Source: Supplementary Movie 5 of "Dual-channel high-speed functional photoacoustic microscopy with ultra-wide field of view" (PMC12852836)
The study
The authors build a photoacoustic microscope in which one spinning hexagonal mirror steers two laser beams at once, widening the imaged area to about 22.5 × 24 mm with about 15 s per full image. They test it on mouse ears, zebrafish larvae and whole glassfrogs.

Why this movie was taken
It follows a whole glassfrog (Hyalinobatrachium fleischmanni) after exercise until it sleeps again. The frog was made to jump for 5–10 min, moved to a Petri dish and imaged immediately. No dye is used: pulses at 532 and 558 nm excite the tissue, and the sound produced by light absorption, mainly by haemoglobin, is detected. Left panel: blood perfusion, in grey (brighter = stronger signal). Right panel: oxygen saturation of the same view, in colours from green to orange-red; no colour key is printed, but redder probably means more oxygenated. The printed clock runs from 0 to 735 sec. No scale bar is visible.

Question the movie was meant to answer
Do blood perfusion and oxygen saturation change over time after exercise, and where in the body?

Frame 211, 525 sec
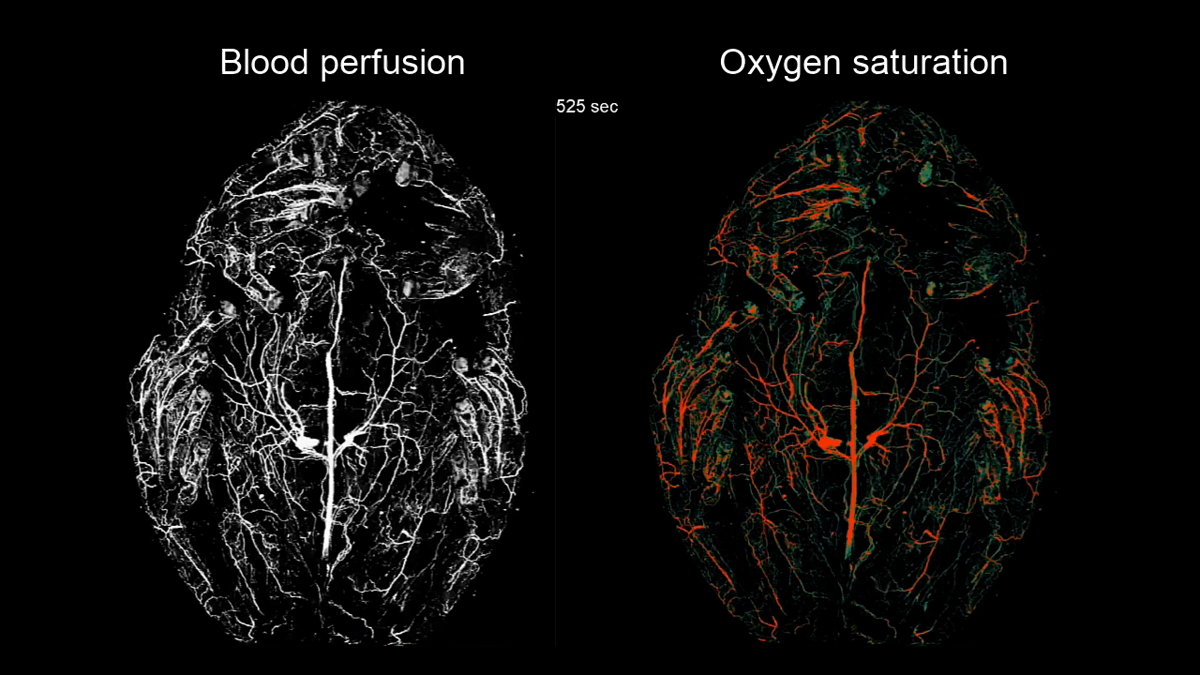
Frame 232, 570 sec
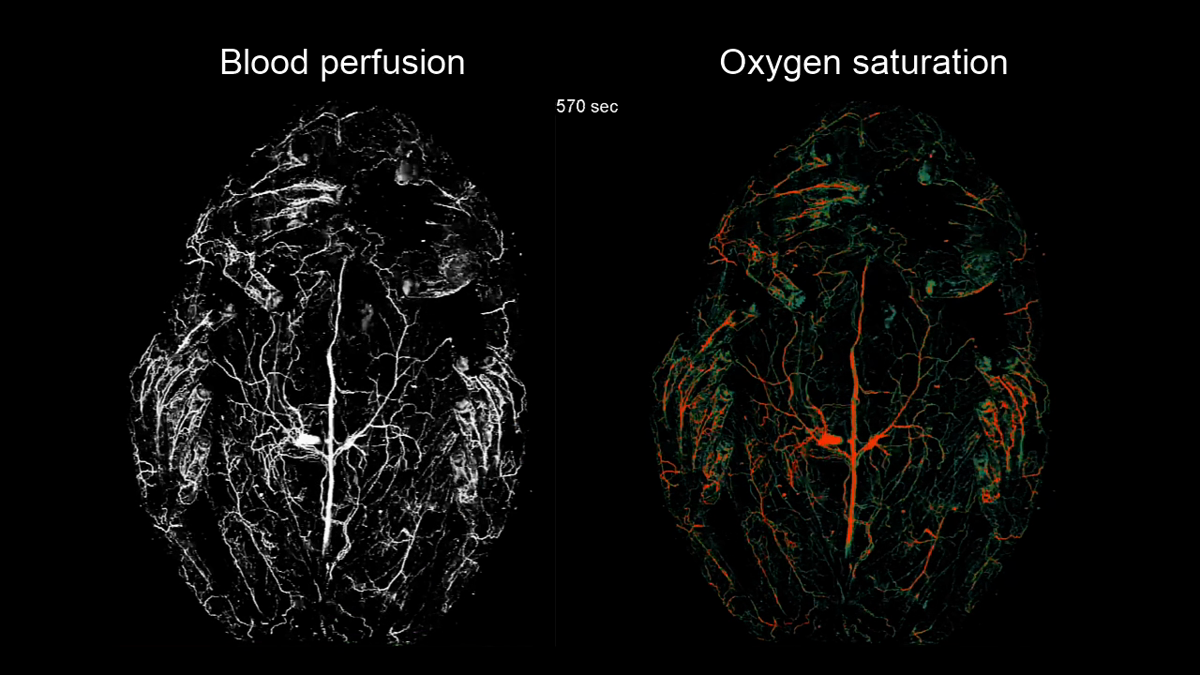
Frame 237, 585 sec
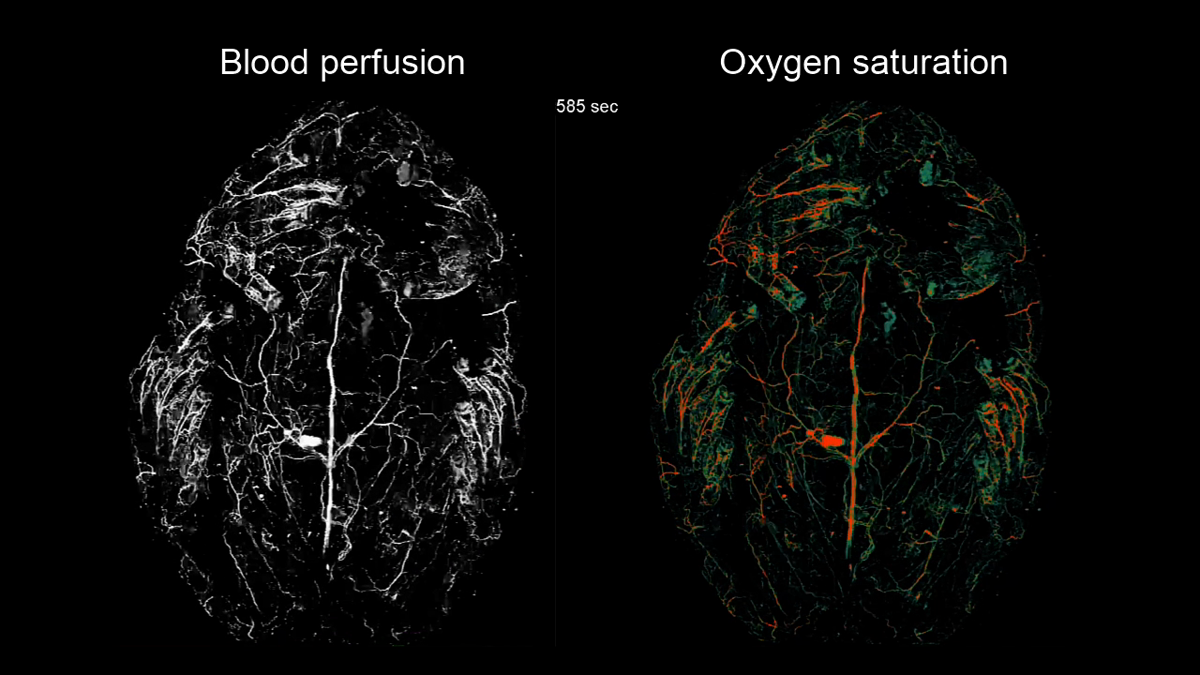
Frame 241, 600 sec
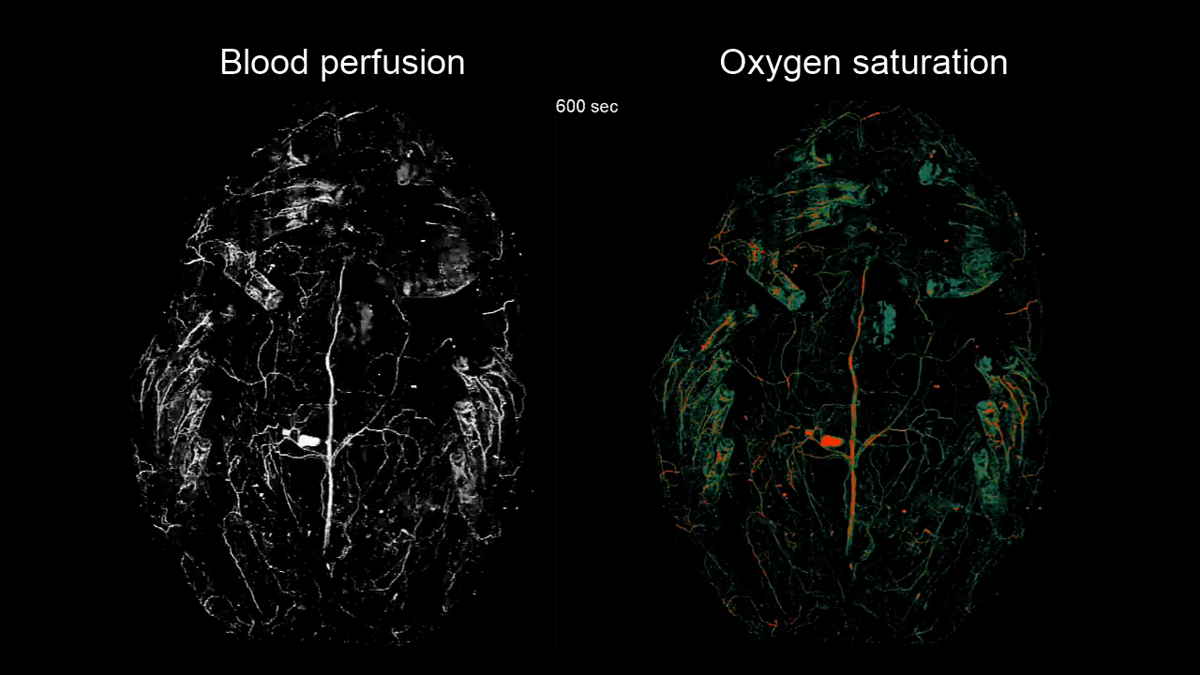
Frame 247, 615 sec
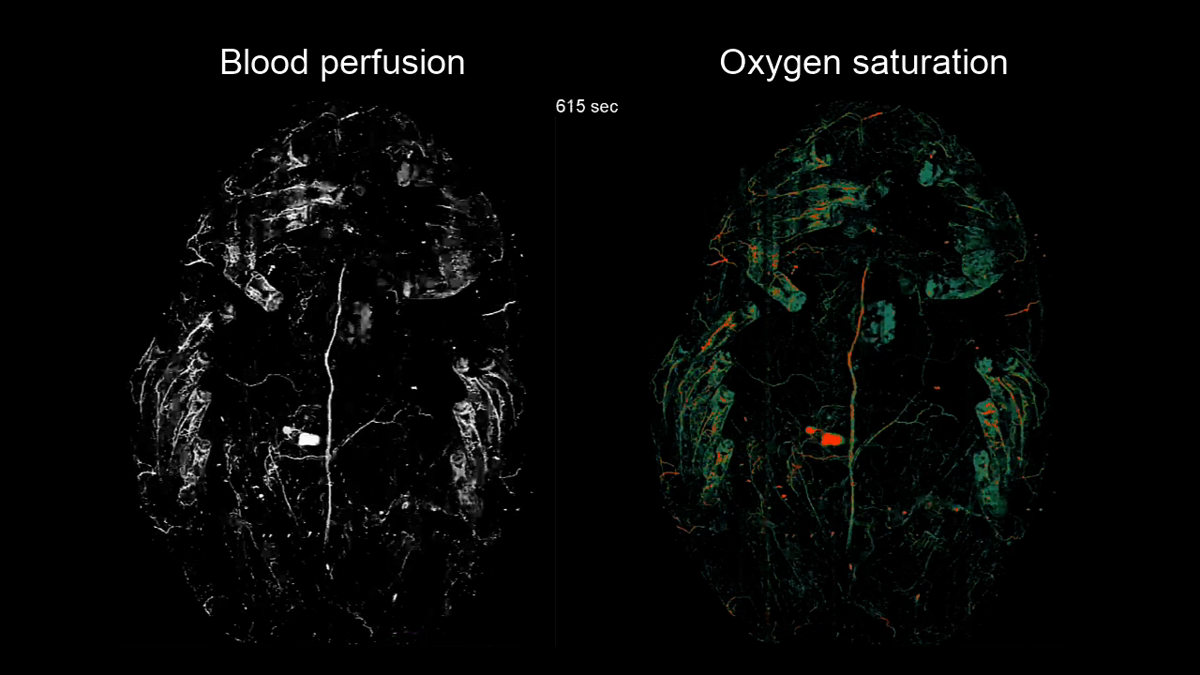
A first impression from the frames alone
Red-cell signal leaves in two phases: a slow regional fall, then a steep body-wide fall within about a minute. Seen: the midline vessel and tailward plexus decline slowly from about 465 sec. From 555 to 615 sec most belly and hindlimb vessels disappear in both kinds of scan, and the loss then slows. The frog had already been still and well filled for over seven minutes. Established: sleeping glassfrogs store most red cells in the liver. Inference: a switch-like event, such as a change in nerve or hormone drive, a sphincter or trapping in the liver, fits a steep onset after a long plateau better than passive settling alone. The early midline fall may reflect reduced hindlimb and pelvic return before the switch.

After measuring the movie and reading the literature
Resting glassfrog empties its vessels within a minute
In one glassfrog lying still after exercise, vessels stayed full of blood for about eight minutes and then emptied over the whole body almost together within about a minute while the liver brightened, after a small earlier dip that was stronger in the rear of the body.

What cannot be tested here comes first: there is one frog, no second emptying movie, no heart rate, flow, sleep score or drug, and only display-processed images. The cause of the emptying is untested.

What is seen is clear. The frog's vessels stay well filled for about eight minutes. Whole-body signal then drops to 0.87 of the late plateau at 555 s, 0.61 at 585 s and 0.34 at 615 s, and levels off. The liver area brightens from 570 s and ends two to three times brighter. The body does not shift at the step. Regions change in opposite directions and to different levels, so a uniform gain change cannot be the explanation, although my search for a clean unsaturated control failed. Movement of red cells into the liver, the established resting habit of these frogs, is the best reading, at about 85%.

The stage reverses direction between scans, which displaces alternate scans by about -20 s at the head and +12 s at the tail. With that corrected, half-loss falls at 581-593 s in all 11 body areas, and 40 rear blocks and 53 front blocks have medians within two seconds of each other. The steep fall is synchronous at this time resolution; there is no regional sequence in it.

The earlier, slow fall is weaker. At 480-540 s, 26 of 40 rear blocks were down by more than 5%, against 16 of 53 front blocks, and the difference appears in even scans and odd scans separately. The rear/front ratio was low in 7 of 7 scans from 465 to 555 s. But 8 rear blocks did not fall, and the rear was still above its level in the first four minutes. It may be a fluctuation and not the first stage of emptying. A two-phase line clearly beats one smooth curve only in the left plexus; for the whole body the smooth curve is better. The narrowing of the midline vessel on screen cannot be separated from loss of cells.

The core is not new. Fig. 5d plots this recording from about 359 s onward (r = 0.997 body, 0.97 liver), with the slow and steep loss and the liver gain, though the text calls it gradual. It leaves out the first six minutes. Regional timing, synchronous half-loss and the partial refill of the rear belly at 675-705 s are unreported there. The original liver-storage paper was not open, so its kinetics are unchecked. The switch idea is a hypothesis for repeats with heart rate and fixed gain recorded together.

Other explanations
1. Gain, laser or focus change. About 5%. Against: regions change in opposite directions. For: no clean unsaturated control.

2. Movement. About 2%. No shift at the step; the right foot drifts up to about 2 px, mainly after it.

3. Scan-direction artefact making the regional order. Real (up to about 20 s) but the rear/front difference is present within even scans alone and odd scans alone, so it is not the cause.

4. Early rear dip is a slow fluctuation, not the first stage of emptying. About 45%. For: the rear had risen beforehand and stayed above its 0-225 s level; 8 of 40 rear blocks did not fall and 16 of 53 front blocks did. Against: 7 of 7 scans low and it runs into the steep fall.

5. One smooth accelerating process instead of two phases. About 50%. Best for the whole body; against it, the left plexus.

6. Lower cardiac output or vasoconstriction with little liver storage. About 12%. The liver rises during the steep phase, not during the early dip.

7. Acute deterioration instead of sleep. Low, not excluded; sleep was not scored in anything I saw. The rear belly partly refills at 675-705 s (left plexus 0.16 to 0.54).

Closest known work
PMC12852836 (source, opened): nearest paper I could open, and the same recording. Same: whole-body loss, liver gain, sO2 loss. Left over: regional timing and synchronous half-loss, in one frog.

PMC9984244 (Taboada et al. 2022, Science; tried twice, not in the open collection): as cited by others, resting glassfrogs store red cells in the liver. I could not check whether it gives emptying kinetics or regional order, so novelty of the leftover part is unproven.

PMC13727370 (passages opened): restates liver storage at rest; no time course in what I read.

Searches on amphibian sequestration and hepatic control found nothing closer.

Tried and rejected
- Regional order from printed scan times: rejected, because alternate scans sweep in opposite directions.
- Large gain or motion explanation: rejected; a clean unsaturated gain control was tried and failed.
- Sharp whole-body breakpoint: not supported.
- Head-to-tail order of half-loss: not seen. The first reader's sequence holds only for the small early dip.
- sO2 loss leading perfusion loss: not seen.
- Movie 6 as a repeat: shows only filling, from about 13 to about 30 display units in roughly 3-4 scans.
- Vessel narrowing against red-cell loss: undecidable in a saturated display.

